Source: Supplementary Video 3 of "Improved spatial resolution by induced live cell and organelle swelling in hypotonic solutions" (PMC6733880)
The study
The authors replace the culture medium of live mammalian cell lines with a hypotonic solution (deionised water, or water mixed with medium), image cells and organelles carrying fluorescent marker proteins, and test what this does to them and whether it is useful for light microscopy of protein locations.

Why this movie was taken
It follows mitochondria in a live COS-7 cell (monkey kidney line) before and after deionised water is applied, using two markers for different mitochondrial compartments. Green is TOMM20-GFP, an outer mitochondrial membrane protein; red is mCherry-Mito, targeted to the mitochondrial matrix; overlap appears yellow. Single panel, merged colours. Each frame is a maximum intensity projection of a confocal z-stack (Leica SP8, 93x objective, 74 nm pixels, 500 nm z-steps). The printed clock runs from 0 to 252 s; water was applied at 10 s. The file has 17 frames, about 15 of them distinct. Scale bar 10 µm.

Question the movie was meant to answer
Do the shape and size of the mitochondria, and the positions of the two markers relative to each other, change after water is applied, and if so how and when?

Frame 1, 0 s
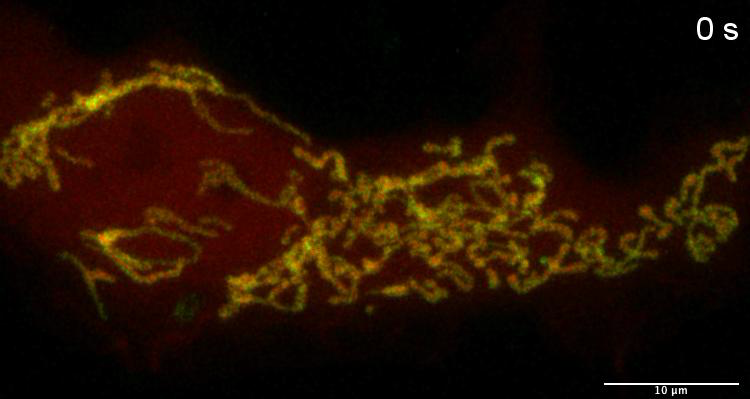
In this COS-7 cell, the mitochondria still form an intact network of tubules before any water is added. Each tubule has a smooth outer membrane, marked by TOMM20, a receptor of the protein import machinery, and a folded inner membrane enclosing the matrix, where mCherry-Mito is imported. Motors, microtubules and balanced fusion and fission normally keep such tubules long, curved and spread through the cell. Here they loop and branch through the cytoplasm, bundle along one side of what is probably the nucleus, and extend into a narrow arm of the cell.

Both markers run together along nearly every tubule. The tubules are so thin that outer membrane and matrix can barely be resolved, although TOMM20 slightly flanks the matrix signal in places. The matrix marker is uneven, with brighter beads, and its faint haze through the cell body is probably mCherry that was not imported.

The experiment tests osmotic balance. Water should enter the cell and dilute the cytosol. The outer membrane's porin channels pass small solutes, so the inner membrane is the main osmotic barrier and the matrix should take up water. Folded cristae hold spare inner membrane, so tubules could swell and round up, separating the two markers.

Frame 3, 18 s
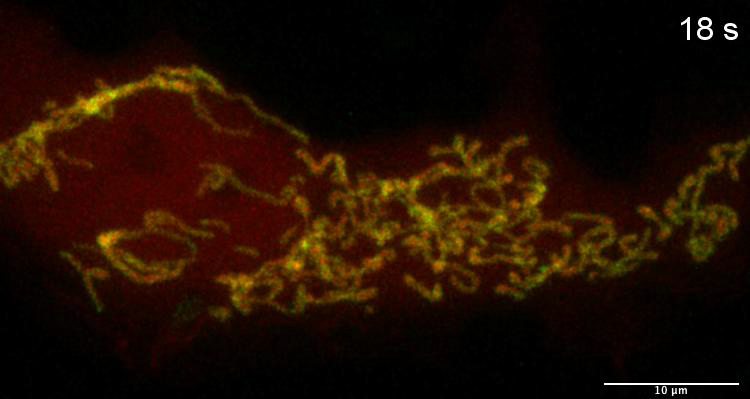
About 8 s after water was applied, the mitochondria have not yet visibly responded: they remain long, thin tubules of about their earlier calibre, with no rounding. TOMM20 and the matrix marker still run together, so outer membrane and matrix have not separated, and the beaded matrix signal persists.

The tubules have moved, though. In the crowded region beside the probable nucleus, several bend or shift by about a micrometre or more, a gap opens below the upper strand, and short pieces near the lower cell edge are rearranged. Tubules over and around the probable nucleus keep nearly the same outlines. Normal motor-driven motility could explain this local movement over 18 s; early cell swelling may contribute, but the cell outline shows no clear expansion. Projected stacks cannot tell whether rearranged pieces divided or merely slid apart.

The lag probably reflects the time water needs to mix with the medium, enter the cell and dilute the cytosol enough to draw water into the matrix.

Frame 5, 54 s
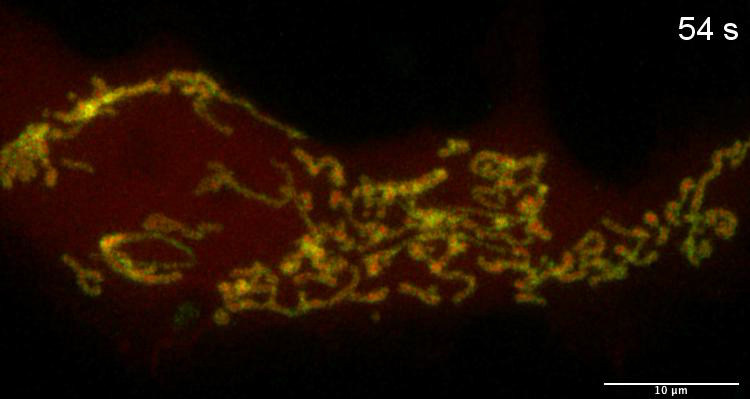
The mitochondria have begun to respond to the water. Many tubules beside the probable nucleus are now thicker and blunter, and some show rounded knobs of matrix marker rimmed by TOMM20, joined by thinner stretches. The earliest clear rounding is a piece off the network tip, an isolated round body about 1.1 µm across by 36 s. Water is probably entering the matrix and unfolding cristae, while membrane tension favours beads over even tubes. TOMM20 still encloses the matrix marker, so the outer membrane has not visibly come away or burst.

The network is also opening up. The upper strand lost its visible link to the branches at its far end by 36 s, leaving that end free and blunt, while finer tubules run straighter through the centre. Fission, or swelling and retraction pulling contacts apart, could explain this. The response is uneven: the loop over the probable nucleus and the thin strand along its edge hardly change.

The unimported mCherry haze over the probable nucleus, steady until 18 s, is about a tenth dimmer, while both mitochondrial markers hold their brightness. That fits dilution by incoming water better than bleaching. The cell outline does not widen, so any swelling may be mostly in height.

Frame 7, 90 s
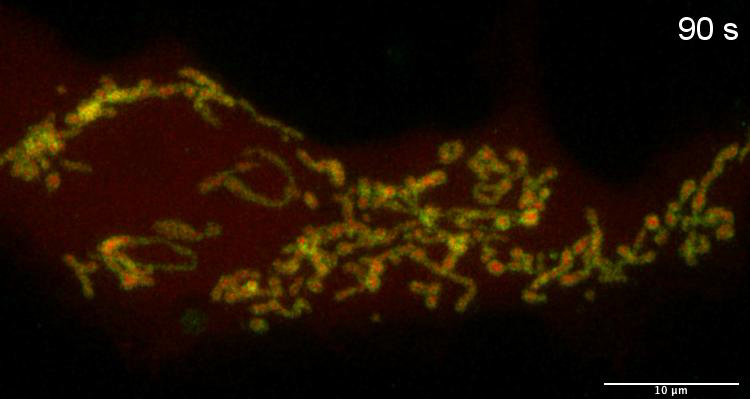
The swelling continues and spreads, and the tubules are turning into chains of beads. More mitochondria beside the probable nucleus, and along the narrow arm, now carry round knobs in which a matrix core sits inside a TOMM20 rim, though such rims still mark only about one matrix peak in six. The rim probably resolves because the organelle has widened, not because outer membrane and matrix have parted; the two stay concentric. The bright cores suggest matrix collecting in the knobs, whose thickness outweighs dilution by incoming water.

The change is gradual, with no sudden step in this interval. The long tubule near the lower cell edge has already parted by 72 s and lies in short, blunt pieces by 90 s, and a small fragment near the upper edge becomes a ring, perhaps by curling. Fission or tension-driven pinching could contribute, but thin links may persist unresolved.

The thin strand bordering the probable nucleus, which had lagged, now begins to bead. A slender tubule over the nucleus bows into an open loop without much thickening, although a short strand inside the loop already carries a brighter matrix bead, so the response remains uneven.

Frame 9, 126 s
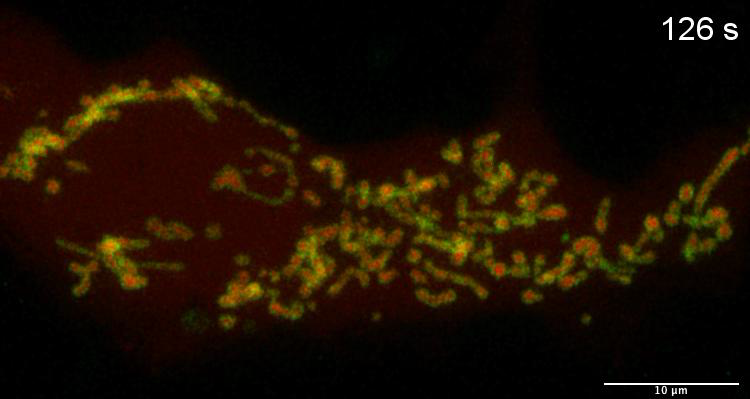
The matrix cores now stand out inside their outer membranes. About a third of the matrix peaks sit within a brighter TOMM20 rim, roughly twice the share at 90 s, and that step is already complete at 108 s. The simplest reading is that many organelles have become wide enough for the two compartments to be resolved. A short curved piece below the centre shows an intermediate state: matrix marker is brightest at its two ends and weaker between, but still runs through the whole piece inside one continuous TOMM20 outline. Matrix is therefore becoming uneven without visibly being cut into separate compartments, and nothing shows rupture.

The network keeps coming apart at a steady pace. By 108 s a long central tubule has parted from its branched neighbour, and the strand inside the slender loop over the nucleus has become an isolated matrix spot beside a thick knob, perhaps by pinching and retraction. After 108 s the hairpin over the probable nucleus opens into separate straight arms, and the small ring near the upper edge becomes a lobed cluster. Fission or swelling tension could sever thin links, although some pieces may only have slid apart. The slender loop itself, largely spared until now, begins to bead.

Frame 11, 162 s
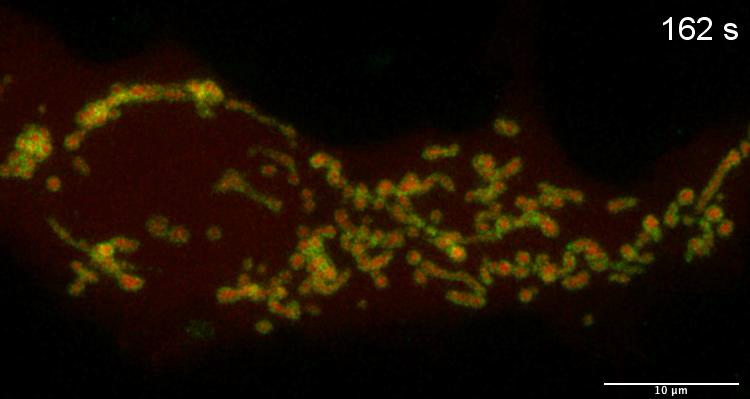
Mitochondria continue to fragment and round up, but the outer membrane still encloses the matrix. More pieces between the probable nucleus and the narrow arm are short beads or rods, and about half of all matrix peaks now sit inside a distinct TOMM20 rim, as expected if swelling continues.

Breakage goes on in the sparser network around the nucleus. The slender loop gives way on its lower side by 144 s, and by 162 s it is a knob with a short, thicker tail plus a separate upper arc, consistent with recoil after a thin tube snaps. The lower arm of the opened hairpin also withdraws into its thick base. The bundle along the nuclear edge parts after 144 s, leaving a compact clump. Fission could contribute to these breaks.

Freed pieces also move: one leaves the top of a chain and drifts toward the cell edge. The lobed cluster unfolds into a rod, supporting the earlier idea that its ring stage was a curled tubule. Motors, or weaker tethering in a diluted cytosol, could explain this. Some longer tubules persist, so the response remains uneven.

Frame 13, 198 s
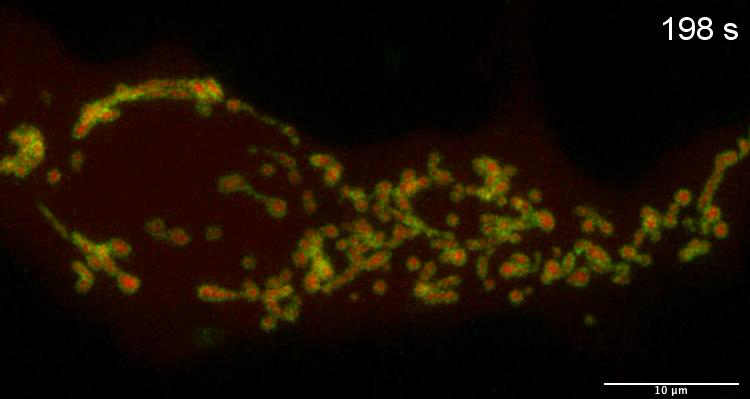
Swelling now favours round knobs joined by thin necks, and more of the remaining long tubules fail, mostly after 180 s. Over the probable nucleus, the knob-and-tail piece becomes a dumbbell: its far end rounds up while a thin thread still joins the two ends. This fits pearling, in which membrane tension drives contents from the neck into the ends, and shows that beading can precede separation.

In the crowded region, central pieces that lay apart at 126 s line up into what looks like one long tubule by 180 s, then lie in short pieces again by 198 s. They may only have touched end to end, so this parting need not be the breakage of an intact tubule. The hairpin near the lower cell edge collapses into blunt rods. Tension could snap thin necks, though fission may contribute. The piece that had drifted toward the upper edge appears to return against its cluster by 180 s, so freed pieces are not simply dispersing; contact does not prove fusion.

TOMM20 still surrounds the enlarged matrix cores, without visible outer-membrane rupture. The bundle along the nuclear edge stays elongated, so the response remains uneven.

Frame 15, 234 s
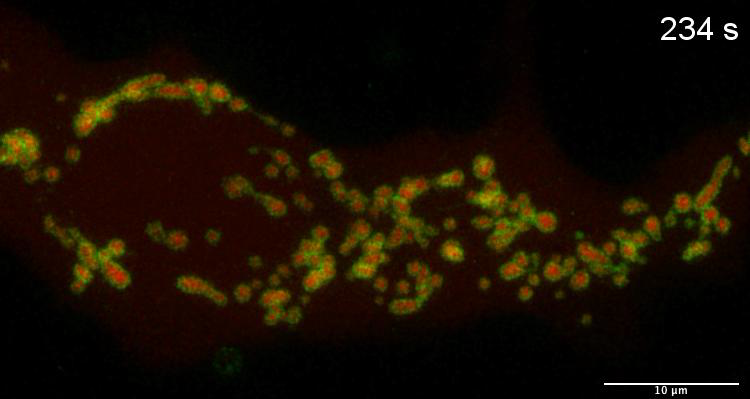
Swelling now overtakes most of the elongated mitochondria that remained, mainly after 216 s. The bundle along the nuclear edge, spared until now, resolves into short rods and beads with separate matrix cores. The rod below the nucleus, still joined to its neighbour at 216 s, comes apart into a blunt rod and a round bead. The last parallel tubules in the crowded region become short, stout bodies. The share of matrix peaks inside a TOMM20 rim, level since 162 s, rises again to about three in five.

Some mitochondria now look very compact. A bent, knobbed piece in the centre and the end of a hooked one near the upper edge become nearly round bodies about 1.5 to 1.9 µm across. As water fills the matrix, a sphere holds the most volume for its membrane, so they may be rounding up. The central body's matrix core is oblong, however, so it may equally be two knobs overlapping in projection or a rod seen end-on; merging is not shown.

The dumbbell over the nucleus keeps its neck, so beading need not end quickly in separation. TOMM20 still rims the matrix cores: shape has changed greatly, but the order of the compartments has not.

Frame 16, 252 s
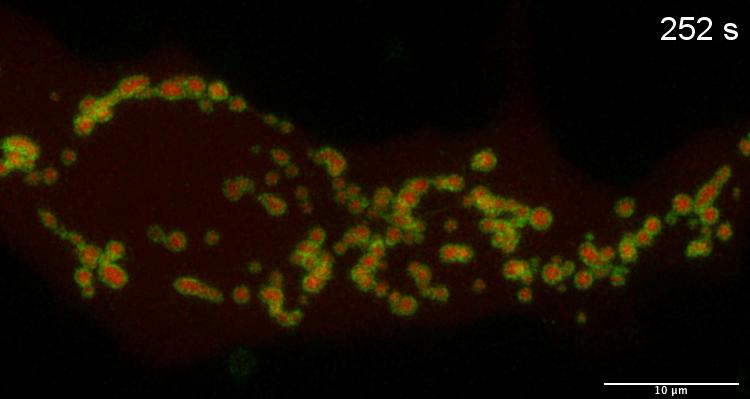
Swollen mitochondria are still breaking into beads and rounding up, four minutes after the water was applied. The curved piece below the centre divides into a nearly round bead with a small bud and a separate, bent remnant. The dumbbell over the nucleus loses its visible neck, so there pearling does appear to end in separation. A thread too thin to resolve may remain: elsewhere, in the open gap in the crowded region, a faint line of TOMM20 without detectable matrix marker is just visible. Along the nuclear edge, rods shorten into stout beads with distinct matrix cores.

The compact central body lies as a short rod, about 2.6 by 1.5 µm, with two matrix cores inside one TOMM20 outline, so its knobs have not merged into a single sphere.

Two thirds of the matrix peaks now sit inside a TOMM20 rim, with no visible rupture. Over the movie, the mitochondria change from thin tubules to swollen beads and short rods, gradually and unevenly, while the outer membrane stays around the matrix. The mCherry haze over the nucleus has fallen to about half, as expected if water has diluted the cell. A few rods still persist, so the response has not clearly finished.

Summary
Mitochondria keep their tubular shape through a balance of fusion, fission, motor pulling and osmotic forces. Diluting the cytosol should draw water across the inner membrane into the matrix, with folded cristae supplying spare membrane. At 0 s this COS-7 cell has long, branched tubules, with TOMM20 and the matrix marker almost superimposed. At 18 s, 8 s after the water, tubules have moved but not visibly swollen. A first isolated round body appears by 36 s; by 54 s many tubules are thicker and knobbed, and by 90 s bead chains are spreading. By 108 s many more matrix cores sit inside a visible TOMM20 rim. Thin tubules over the nucleus break between about 90 and 162 s, and most remaining long tubules shorten between 180 and 234 s. At 252 s mostly beads and short rods remain. Swelling and membrane tension probably drive this pearling, perhaps helped by fission; the movie cannot separate them. In other work, calcium-induced pearling can occur without the canonical fission machinery (PMC13627768).

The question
Shape and size clearly change. Tubules roughly half a micrometre wide (0, 18 s) thicken and bead (54, 90 s), fragment (from about 72 s) and become beads and short rods, the larger isolated ones about 1 to 2 µm across (252 s). The total projected length of mitochondria falls by about two fifths. The change is gradual and uneven.

The markers change from near overlap to a matrix core inside a TOMM20 rim. Such rims surround about 3 to 4% of matrix peaks at 0 and 18 s, about 15% at 54 to 90 s, 35 to 37% at 108 and 126 s, and 67% at 252 s. Their order never changes, and no outer membrane rupture is visible. Widening alone could make the rim resolvable, so a larger gap between compartments is not shown.

The movie answers shape and timing clearly for this cell, but marker spacing and cause only partly: there is one cell, one pre-water frame and no untreated control. Another movie of the study shows the same beading in COS-7 and three other lines, with a return toward tubules once medium is restored.

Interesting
1. The matrix marker becomes lumpier along the organelles (its local variation rises by about two thirds) while TOMM20 stays as even as before. Matrix may flow from necks into beads, or beads may simply be thicker; the pieces examined at 126 and 252 s keep matrix signal between their brighter parts. In neurons the inner compartment can constrict independently of the outer membrane (PMC5472732), but that is not shown here. Sure of the pattern, unsure of the mechanism. Photobleach one bead and watch whether its neighbours lose signal; add an inner membrane marker and electron microscopy; repeat in Drp1-deficient cells.

2. Slender tubules over and beside the nucleus bead later than the crowded region. Calibre, cristae reserve or attachment to the cytoskeleton could set the delay. Fairly sure of the delay, unsure why. Measure beading time against initial diameter in many cells, with and without microtubule depolymerisation.

3. The mCherry haze over the nucleus, probably unimported protein, starts to dim only after water and falls by about half, while the summed signal of each mitochondrial marker falls by only about a fifth and the cell outline does not widen. Bleaching alone is therefore unlikely. In a U-2 OS cell from the same study, nuclear haze falls by more than a third in water and returns fully in medium, which points to reversible dilution. Fairly sure of dilution, with some bleaching or leakage possible here. Measure cell and nuclear volume and restore medium in this cell type.

